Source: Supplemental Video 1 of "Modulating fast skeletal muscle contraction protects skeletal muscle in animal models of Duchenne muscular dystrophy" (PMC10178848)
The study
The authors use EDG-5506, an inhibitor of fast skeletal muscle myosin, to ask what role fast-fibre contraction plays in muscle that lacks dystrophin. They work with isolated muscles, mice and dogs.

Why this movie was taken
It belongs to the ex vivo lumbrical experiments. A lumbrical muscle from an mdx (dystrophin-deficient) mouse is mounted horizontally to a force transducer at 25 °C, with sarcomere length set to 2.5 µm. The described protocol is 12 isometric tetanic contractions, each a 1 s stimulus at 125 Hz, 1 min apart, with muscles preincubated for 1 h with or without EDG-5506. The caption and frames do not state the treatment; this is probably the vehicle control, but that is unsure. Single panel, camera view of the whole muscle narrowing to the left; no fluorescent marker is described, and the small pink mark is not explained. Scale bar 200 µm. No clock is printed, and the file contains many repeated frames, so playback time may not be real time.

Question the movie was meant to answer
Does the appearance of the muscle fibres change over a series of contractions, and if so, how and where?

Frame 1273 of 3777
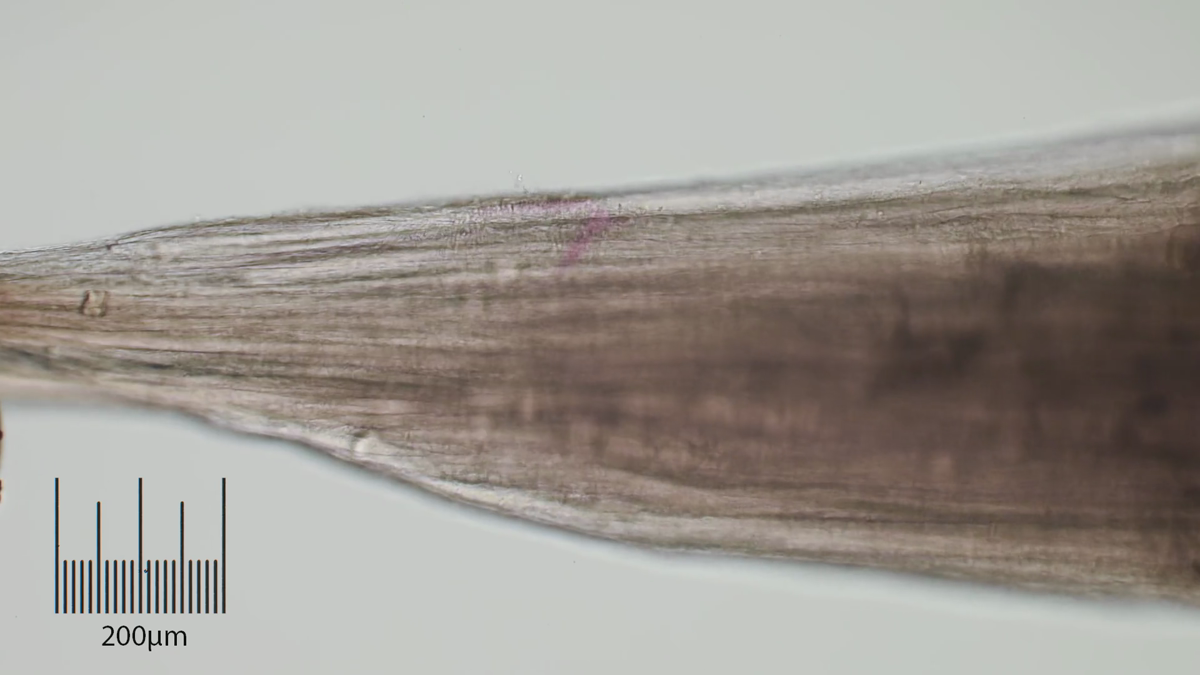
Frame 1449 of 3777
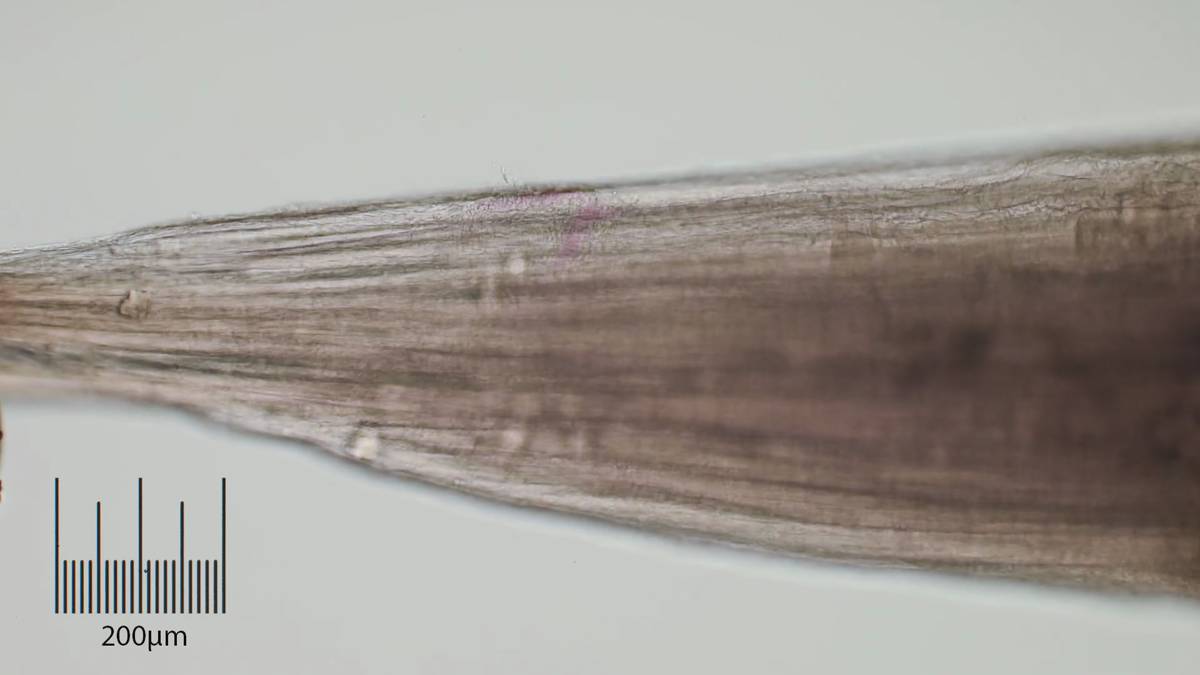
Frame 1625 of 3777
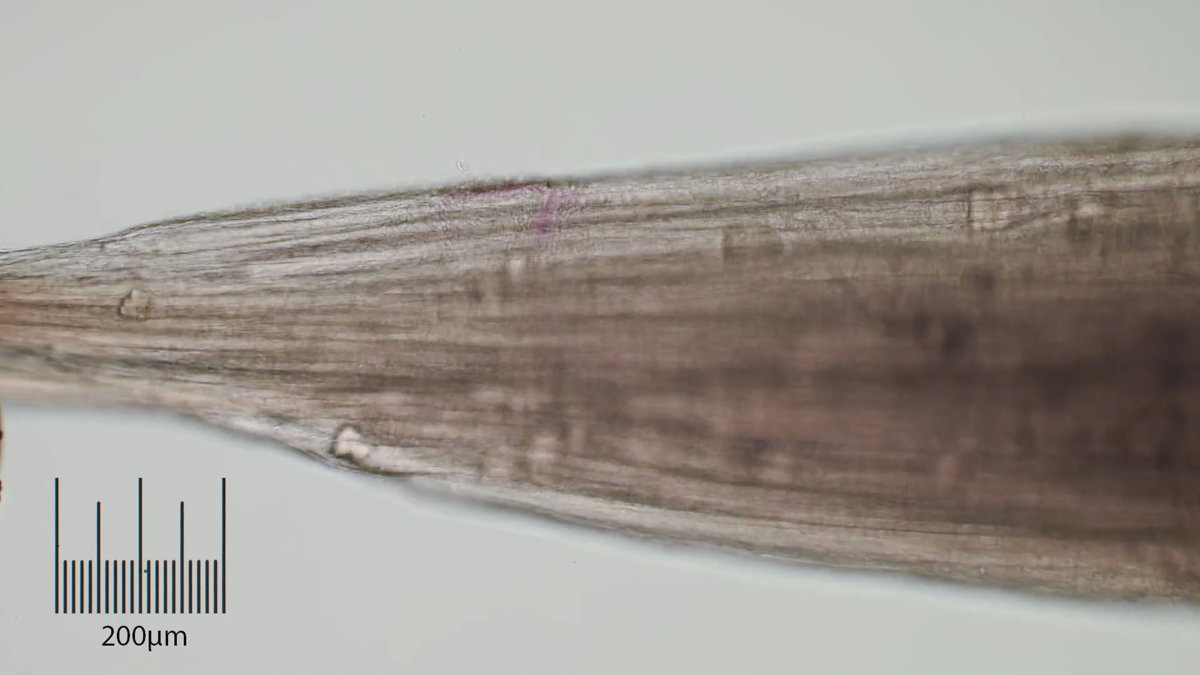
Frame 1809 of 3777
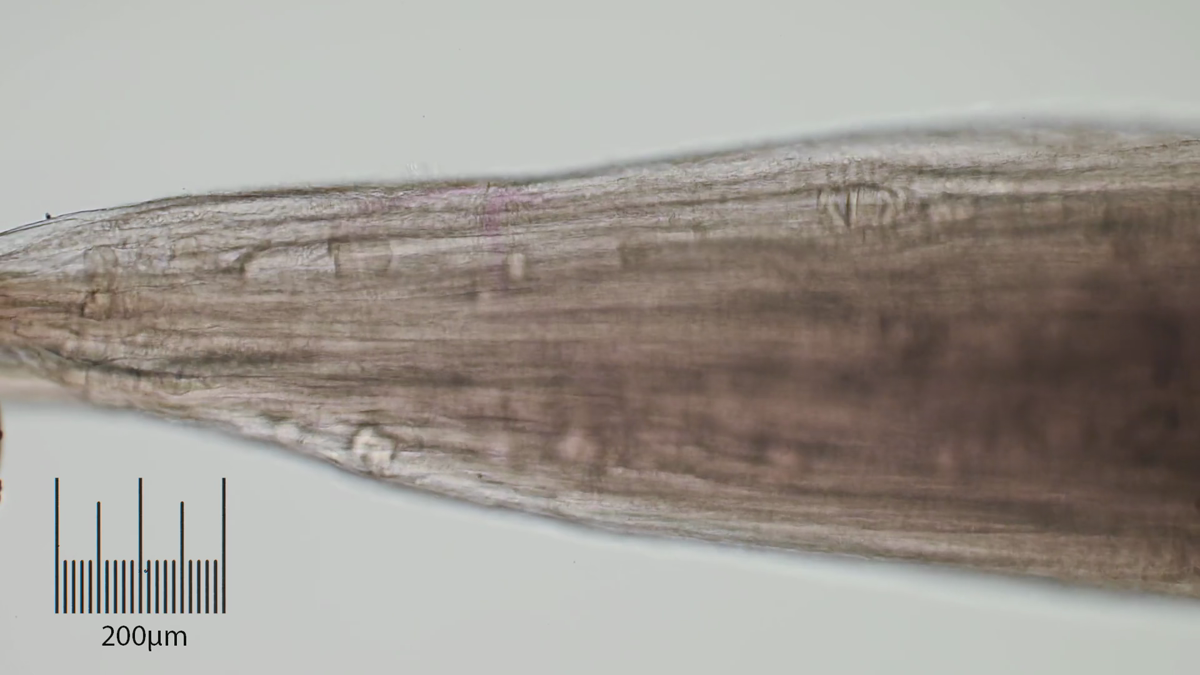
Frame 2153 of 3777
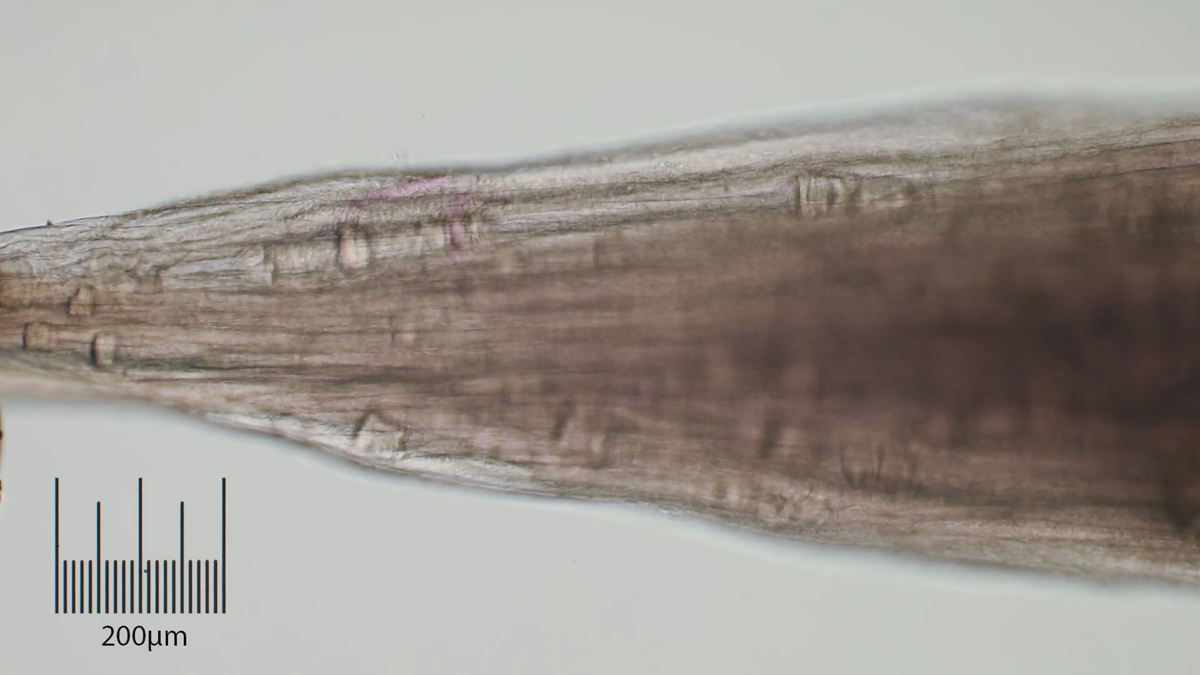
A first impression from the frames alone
Square-edged fronts run along the upper side: torn stump or travelling contracture boundary?. One square edge travels about 430 µm between contractions, and a train of folds then runs about 280 µm in some 50 frames. If 180 frames represent one minute, these are roughly 8 and 17 µm per second, very slow for freely shortening fast fibres. Persisting boxes and fragments favour moving material, but the uneven advance and newly appearing folds also fit a boundary of overcontraction recruiting new sarcomeres as it goes. The distinction matters: a moving front could spread injury along a fibre that is not broken. The speeds are conditional on the assumed time base.

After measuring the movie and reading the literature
Torn fibre piece slides; wave not supported
In one dystrophin-lacking mouse muscle, a square-edged "front" seen between contractions is best read as a short damaged piece of muscle fibre dragged towards the tendon in sudden slips, rather than a wave of overcontraction spreading along an unbroken fibre.

The test that would settle this, material markers with calcium imaging, cannot be run here, and one measurement goes against my reading: texture just ahead of the edge moves only 21-44% as far as the edge during slow creep. What follows rests on two runs in one muscle, only one of them fully measured.

The observation is real. In the upper taper a square-edged dark box moves about 435 um towards the tendon between frames 1632 and 1793; after the next tetanus a cluster of folds advances about 270 um in 42 frames. If 180 frames are one minute, the averages are about 8 and 19 um/s. The first average hides slow creep broken by three slips, none coinciding with a tetanus.

Is this torn material or a travelling boundary? The box stays 50-73 px long in 10 of 10 frames, with no growth against distance travelled. A boundary recruiting sarcomeres should leave a growing contracted zone. Texture inside the box moves with its edge: 58 of 66 px over 11 creep steps, and 151 of 154 px with slips included, although slip matches are poorly unique. In the second run, one box springs right by about 50 px as folds ahead leap left. An advancing front would not be expected to reverse; release of a stretched link would do this, but that is inference.

The lag ahead has an ordinary partial explanation. Two of three rows of the clear strip move exactly as little as deep tissue in the same columns (-14 and -15 against -14 px), so deeper fibres may be showing through an emptied sleeve. The top row (-29 px) does not fit this, so compression or some recruitment remains possible. A single free stump is also too simple: another rounded body leads the box by about 85-120 px and advances with it, and the strand beside the box moves 70% as far in creep.

I conclude that edge A is probably a fragment dragged as tissue nearer the tendon crumples. The force and its calcium trigger are untested in this movie. In vehicle muscles the paper shows resting force and calcium rising between tetani (Supplemental Figure 3C), which is compatible.

Neither of the two other movies shows such structures on sampled frames; their treatments are unlabelled.

The source paper already reports, pictures and counts clots from retracted fibres. The nearest other paper opened describes local hypercontraction followed by retraction in toxin-treated myotubes. The earlier mdx lumbrical paper could not be read. What is left is kinematic detail of a known process.

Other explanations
1) Travelling overcontraction boundary. For: edge overtakes texture ahead by 37-52 px in creep; new folds appear at 1737, x~250-450. Against: box does not lengthen; its texture travels with it; box B reverses. ~0.15 for edge A. Local recruitment in the crumpling tissue near the tendon is not excluded.
2) Free retraction of one torn stump with nothing attached. For: rounded ends and clear strip. Against: two bodies keep a gap of ~85-120 px, and the strand beside the box moves 70% as far in creep. ~0.07.
3) Drift, camera or focus motion. Against: deep tissue and a bright spot at x~517 move 0-4 px per creep step; defocus is confined to tetanus frames such as 1800. ~0.01.
4) Splicing or playback artefact. Only some structures move, and no exactly repeated kept frames. Absolute speeds stay conditional. ~0.02.

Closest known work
PMC10178848 (source, opened): same preparation, reports and counts clots from retracted fibres; no kinematics. PMC10499977 (opened in passages), nearest other paper opened: in toxin-treated C2C12 myotubes hypercontraction "originated at a particular point" and was followed by retraction along the long axis; same order of events, different cell and trigger, no dragged fragment in the passages read. PMC10197332 (opened by word search): single mdx fibres, no match for clot or retraction. PMC4726327 (search entry only): lesions in stimulated myotubes. Ref. 31 is, from memory, Claflin & Brooks 2008 on failing fibres in mdx lumbricals; searches did not find it, so it is unread and may already describe this. What is left as new: the measured constant length, stick-slip movement between tetani, and one reversal.

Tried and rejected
Single-template tracking lost box A after ~1758, locking on another object at x~552. Wide-search displacement gave false matches; replaced by region windows with a uniqueness score. A "neighbour" row at -28 px overlapped the box and was moved to y~214. My earlier statement that the superficial strand carried 86% of the movement is narrowed: it holds only beside the box and with poorly unique slip matches; in creep it is 70% there and 33% ahead of the edge. The earlier gap of 100-125 px is corrected to ~85-120. Length was not measured for box B. Sarcomeres (~2 px) are not resolvable; only every seventh frame is decoded.

